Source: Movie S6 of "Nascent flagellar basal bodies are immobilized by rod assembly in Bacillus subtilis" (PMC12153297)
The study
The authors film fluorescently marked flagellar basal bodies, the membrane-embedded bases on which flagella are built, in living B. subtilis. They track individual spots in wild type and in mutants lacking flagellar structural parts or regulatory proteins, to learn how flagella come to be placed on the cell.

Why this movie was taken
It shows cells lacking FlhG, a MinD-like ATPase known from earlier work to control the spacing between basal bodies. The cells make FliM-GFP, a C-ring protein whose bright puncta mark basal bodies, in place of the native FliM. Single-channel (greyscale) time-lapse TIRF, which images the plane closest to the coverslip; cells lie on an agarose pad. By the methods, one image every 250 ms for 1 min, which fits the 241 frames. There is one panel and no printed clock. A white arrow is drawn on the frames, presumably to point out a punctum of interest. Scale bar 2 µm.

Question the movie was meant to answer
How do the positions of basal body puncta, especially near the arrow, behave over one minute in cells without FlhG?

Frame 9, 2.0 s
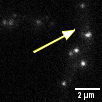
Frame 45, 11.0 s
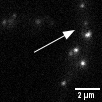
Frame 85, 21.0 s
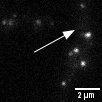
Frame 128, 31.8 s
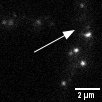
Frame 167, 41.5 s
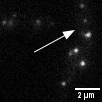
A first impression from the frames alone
A diffusing FliM-bearing assembly coexists with fixed basal bodies in one cell. From 2.75 to about 8 s a single dim punctum can be followed moving back and forth while the bright puncta keep their spacing to about 0.01 µm. Its steps fit roughly 0.006 µm²/s (notes). Similar bouts recur until 41 s. The large difference in mobility within one cell suggests two states, unanchored and anchored, rather than a general loosening caused by loss of FlhG (inference).

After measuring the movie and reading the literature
One wandering flagellar base among fixed ones
In one film of bacteria lacking FlhG, one dim spot marking a flagellar base wanders for about 41 seconds and then stops, while the ten other spots measured stay put; the paper's own title for this movie already says so.

What this movie cannot test comes first. It shows only FliM, in one field, with one moving spot. Whether that spot holds FliF, whether it is immature, and why it stops are all untested, and no second flhG movie exists.

What is seen is clear. One dim spot, well above background and visible by eye, wanders over about 0.66 by 0.66 µm. With the paper's formula its apparent diffusion is 0.0048 µm²/s (95% interval 0.0029-0.0075), in agreement with the first reader. Ten of ten other fitted puncta never exceed the paper's 0.0003 µm²/s cutoff, and spacings among five bright ones hold to 0.007-0.010 µm. An additional punctum had one high window in the automatic tracker, with a median at zero. Six of the ten lie in the same chain as the mobile spot; without a membrane stain, "one cell" is an inference.

At 41.5 s the spot reaches an empty site and stays for 18.5 s. All 100 windows before the stop are above the cutoff and none of 56 after it. The best evidence for a mobile and a fixed condition is thus one spot changing between them. Its continuity is good through the stop, but it was detected in only 114 of the first 166 frames and is nearly lost in frames 71-97, so that the early and late wanderer are one particle is inferred.

An unanchored, immature basal body is the best reading because, in other strains, the paper shows FliF moving with FliM, no FliM exchange, and more mobility early after induction and without the proximal rod. A FliM cluster without a membrane ring is not excluded here. The wider claim of two separate states is not shown: mobile spots occur in all four other movies opened, but their diffusion values run continuously through the cutoff, and no sharp stop appeared in their kymographs. Those movies are crowded and clipped, so they do not settle the matter. Slower spells before the stop are what a single state would also give.

The finding is in the source paper. Movie S6 is titled "Basal body in an flhG mutant is initially mobile and comes to a stop", its legend identifies the moving basal body, the text reports no apparent rise in mobility without FlhG, and the model is capture by rod assembly. I add a diffusion value and a stop time for one particle, and score it low.

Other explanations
1. FliM cluster without membrane ring or export apparatus (about 15%). For: only FliM is seen here. Against: FliF co-movement and FRAP, but in other strains. Not excluded.
2. More than one particle across the frame 71-97 loss (about 15%, compatible with either identity of the spot). For: near-background signal for about 7 s. Against: same zone on return, never two spots above threshold, continuous frames 155-167.
3. General loosening caused by loss of FlhG (under 5%). Against: 10 of 10 other puncta fixed; rare mobile spots in wild type.
4. Drift, focus or noise (under 2%). Against: pairwise spacings steady to 0.007-0.010 µm.
5. Alternating slow and fast spells before the stop. Rolling D spans 0.0005-0.0089, but one-state confined simulations gave minima at least as low in 70% of runs: no evidence for it, and not excluded.

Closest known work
PMC12153297 (opened): the source and nearest paper; same movie, same particle, same reading. Left as new: only a D value and stop time for one particle.
PMC12327844 (opened at passages): FlhG-GpsB in B. subtilis, flagellar clustering without FlhG, FlhG-dependent FliM/FliY assembly; passages seen give no basal body tracking.
PMC4276291 (opened at passages): E. coli membrane protein tracking, 0.05-0.40 µm²/s, ten or more times faster; no basal bodies in the passages seen.
PMC4627819 (abstract only): B. subtilis bactofilins, static and mobile assemblies; a different protein.
The source's reference 104 (E. coli basal bodies with free and restricted diffusion) was not found or opened.

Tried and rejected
Drift, repeated frames, annotation. Two spots at once: none above threshold. Slow spells as wall probing: not distinguishable from one-state confined motion. Separate populations in other movies: not found, rolling D is continuous through the cutoff. Filling the frame 71-97 gap by averaging 3 frames: only weak candidates near background. The automatic tracker gave one fixed S6 punctum at (22, 10) a window maximum of 0.0021, probably a switch to a neighbouring maximum; direct Gaussian fits in a check covered its neighbours L1 (22,4) and L2 (22,38) but not that punctum itself, so its one high window is unexplained (its median is 0.00002). Simulations used D = 0.0055 in a box of the observed range, so they test consistency, not the value of D.

